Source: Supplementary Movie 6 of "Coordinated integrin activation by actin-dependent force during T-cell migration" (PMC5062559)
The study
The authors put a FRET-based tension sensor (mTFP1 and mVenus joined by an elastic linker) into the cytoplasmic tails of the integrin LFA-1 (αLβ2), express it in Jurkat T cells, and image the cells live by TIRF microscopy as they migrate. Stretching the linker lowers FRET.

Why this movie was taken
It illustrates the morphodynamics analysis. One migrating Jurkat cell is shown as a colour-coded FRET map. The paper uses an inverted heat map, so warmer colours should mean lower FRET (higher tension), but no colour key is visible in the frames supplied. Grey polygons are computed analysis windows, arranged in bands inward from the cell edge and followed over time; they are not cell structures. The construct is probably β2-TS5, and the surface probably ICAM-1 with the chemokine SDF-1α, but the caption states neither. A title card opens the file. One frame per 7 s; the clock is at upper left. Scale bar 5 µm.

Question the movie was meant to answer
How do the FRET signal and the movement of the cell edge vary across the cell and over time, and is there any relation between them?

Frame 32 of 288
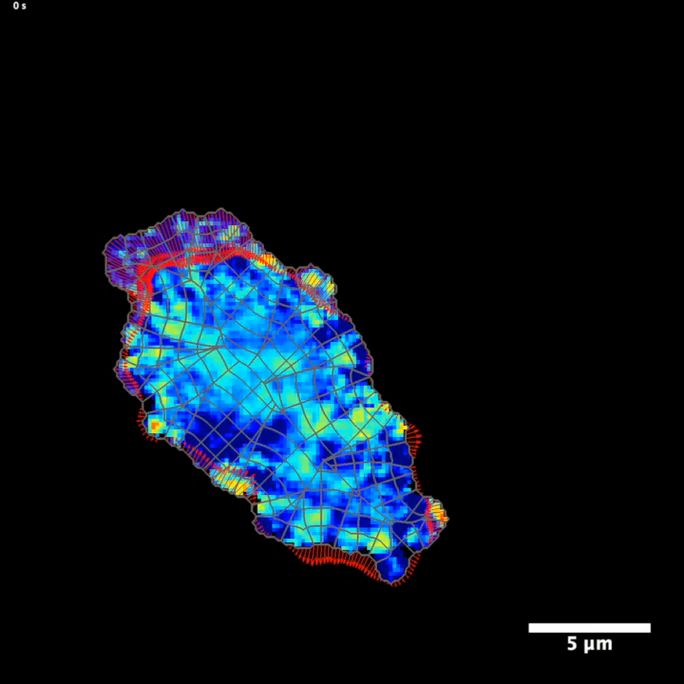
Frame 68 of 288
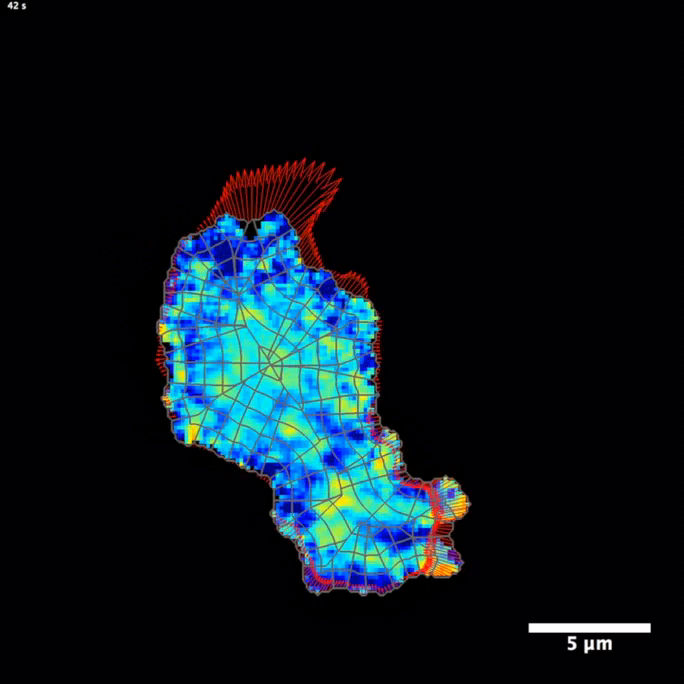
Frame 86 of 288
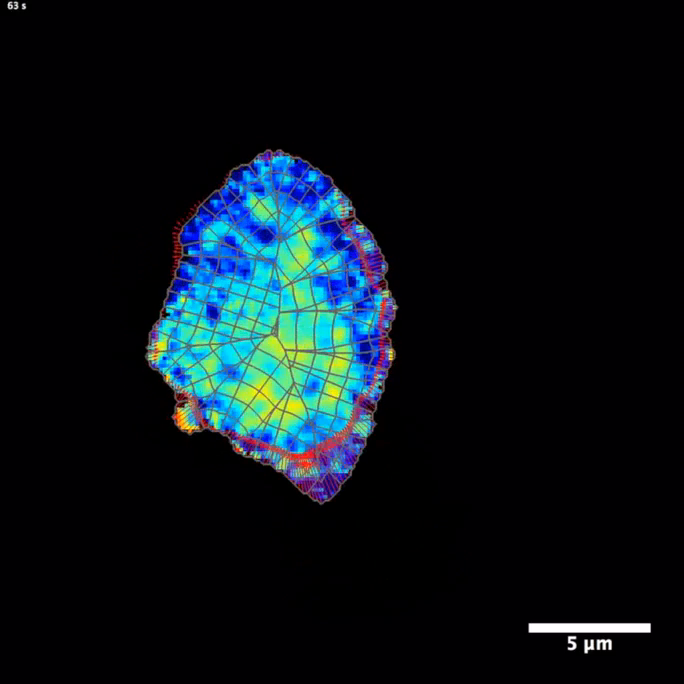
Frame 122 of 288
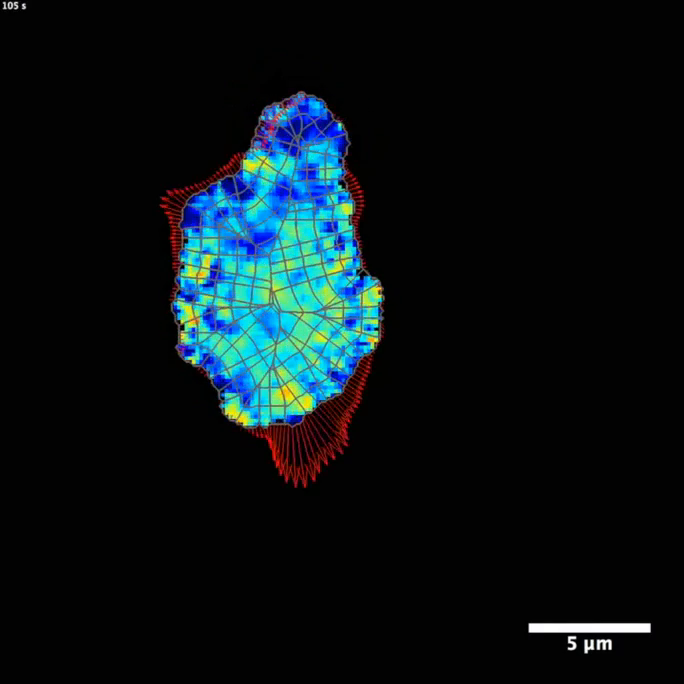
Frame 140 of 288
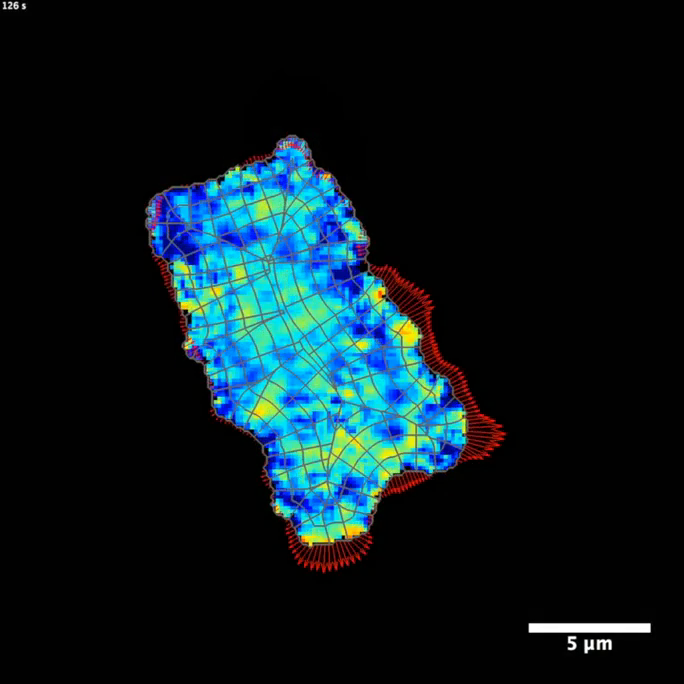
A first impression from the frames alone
Sudden loss of contact at one end is followed within one or two steps by a push at the other. Seen: three large losses share this order. The broad end loses about 2 µm in 0–7 s, and the opposite end is marked to advance about 1 µm in the next step. The tail loses about 6 µm in 56–70 s, and the front throws out a lobe of about 3 µm in 70–77 s. The flank-lobe tail loses about 6 µm in 245–252 s, and the opposite front is marked to gain 1–2 µm next, and has gained nearly 2 µm by 259 s. Established: in other crawling cells, rear release can trigger spreading at the front, probably by lowering membrane tension or freeing membrane and cytoplasm. Inference: the bursts and reversals here may be set partly by mechanical release at the far end rather than by local LFA-1 load, which would help explain why local FRET predicts edge motion poorly. Counterexample: the loss at about 280 s is followed by shrinkage at the other end too. The last front had also begun to advance at 238 s, before the release.

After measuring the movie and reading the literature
Rear release does not reliably precede front bursts
In one crawling T cell, three of seven bursts of forward movement began soon after a large loss of contact at the opposite end, but four did not, and in none of eight cells tested did such losses reliably predict a later push.

The tests that would settle this, many cells at about 1 s per frame with tension measured and tails released on command, cannot be run on these files. The lag test that could be run went against the proposal.

A crawling T cell must push at one end and let go at the other. The first reader saw three large losses of contact each followed by a push at the opposite end, and proposed that release at the rear sets off bursts at the front.

The three events exist. I outlined the cell at all 43 time points. The broad end retreats 2.3 µm and the other end then gains 1.1 µm. The tail shrinks by about 6 µm over 56-70 s and a 3.4 µm lobe appears at 70-77 s. The tail retreats 6.3 µm at 245-252 s and the front then gains 1.8 µm.

Their context weakens the story. In the second event the same front had pushed strongly before the tail let go, then stalled for two steps. In the third it was already advancing. In the first the far end was moving during the loss, and the film begins there. Three of seven burst runs began after a large opposite loss; four did not, including the largest and the longest. Among large-loss steps, 4 of 13 were followed by an opposite push and 4 of 13 were preceded by one (counted). Chance tests were not significant, but they left out the first event.

Some measurements favour the proposal. Loss correlates with later opposite gain above chance at 7 and 14 s (0.21, 0.22), but gain followed by loss scores 0.28, and the difference is not significant. In three other cells, pushes were somewhat larger after losses than before, and one cell came near significance (p = 0.07).

Once each signal's recent past is allowed for, loss predicted a later opposite push in none of eight cells. Push predicted later loss in four of eight, without correction for multiple tests. An artificial response of a quarter of the lost area was detected. Six of the seven extra clips are at 15 s per frame, too slow for fast lags.

The best reading is an ordinary crawling cycle in which ends alternate with no fixed leader. Whether either end drives the other is untested. Nearest in print, forward movement ruptures the rear LFA-1 link in calpain-blocked T cells (PMC2994845), and front-rear coupling in both directions is described (PMC13279283). The source paper plots edge velocity but compares it only with local force. Nothing established is new; a rare boost after very large releases is not excluded.

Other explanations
(a) Release-triggered push by lower membrane tension or freed membrane (first reader): about 15%. For: 3 of 7 burst onsets; the lobe at 70 s; the doubling at 252 s; 4a TS5 at p = 0.07. Against: 4 of 7 onsets unprovoked, the two-step stall in event 2, 0 of 8 cells with predictive power. Tension was not measured. In HL-60 neutrophils, a 10-fold range of adhesion density did not change membrane tension (PMC4900667).
(b) Rear contraction promoting the front by Rho-to-Rac signalling (PMC13279283): about 8%. It gives the same order, so it meets the same negative tests; no Rho or myosin readout.
(c) Display or segmentation artefact: about 5%. The big losses and lobes are plain by eye, but edges under arrows are uncertain, and TIRF shows contact area, so a loss may be lifting off the glass.
(d) None of these, or a mixture: about 7%.
The proposed link to weak FRET prediction is untested; the paper offers noise, under-sampling or heterogeneity.

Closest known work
NEAREST: PMC2994845 (opened at passages): T cells on ICAM-1 with calpain blocked; forward movement builds tension until the rear LFA-1 link ruptures. Same ligand and a T cell; the order is push then release. Differs in using an inhibitor and primary lymphoblasts, with no lag analysis in the passages read.
PMC13279283 (opened at passages): local Rac protrusion raises membrane tension and activates Rho at the opposite end; Rho contraction activates Rac distally; HL-60 and primary human T cells. Covers both orders as mechanism; optogenetics rather than spontaneous release.
PMC4900667 (opened at passages): membrane tension limits actin assembly in neutrophils; adhesion density does not alter tension.
Not opened (search openings only): PMC5863766, PMC3086868, PMC10881163, PMC7380942, on front- and rear-driven initiation, adhesion and edge rates, abrupt tail retractions, and Rho/Rac waves linking the ends.
Retraction-induced spreading in fibroblasts is recalled, not verified: searches in checks did not return it.
LEFT AS NEW: nothing established; at most three anecdotal release-then-push sequences in one Jurkat cell.

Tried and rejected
Velocity-against-opposite-velocity lag correlation, the first reader's refuting test: pooled over all sectors it is identical at plus and minus lag (r = -0.259 at both -7 and +7 s), so it cannot tell order; loss against opposite gain was used instead. First segmentation cut off tails under red arrows and was redone. Dropped clips: 4b F754A (title text entered the mask, areas 14-15 µm2), 1a (short, area jumps), 5a and 5b (too few steps); 5d F766A (neighbouring cells merged). Whole-cell loss against later gain gave no positive lag (r = -0.23 and -0.18 at +7 and +14 s). Movie 7's cell looks the same as Movie 3b's and was used once. Movie 2 was not opened. My earlier wording that pushes more often come first across the movies was withdrawn: 4 of 8 cells, uncorrected, with a non-significant raw asymmetry in the main cell.

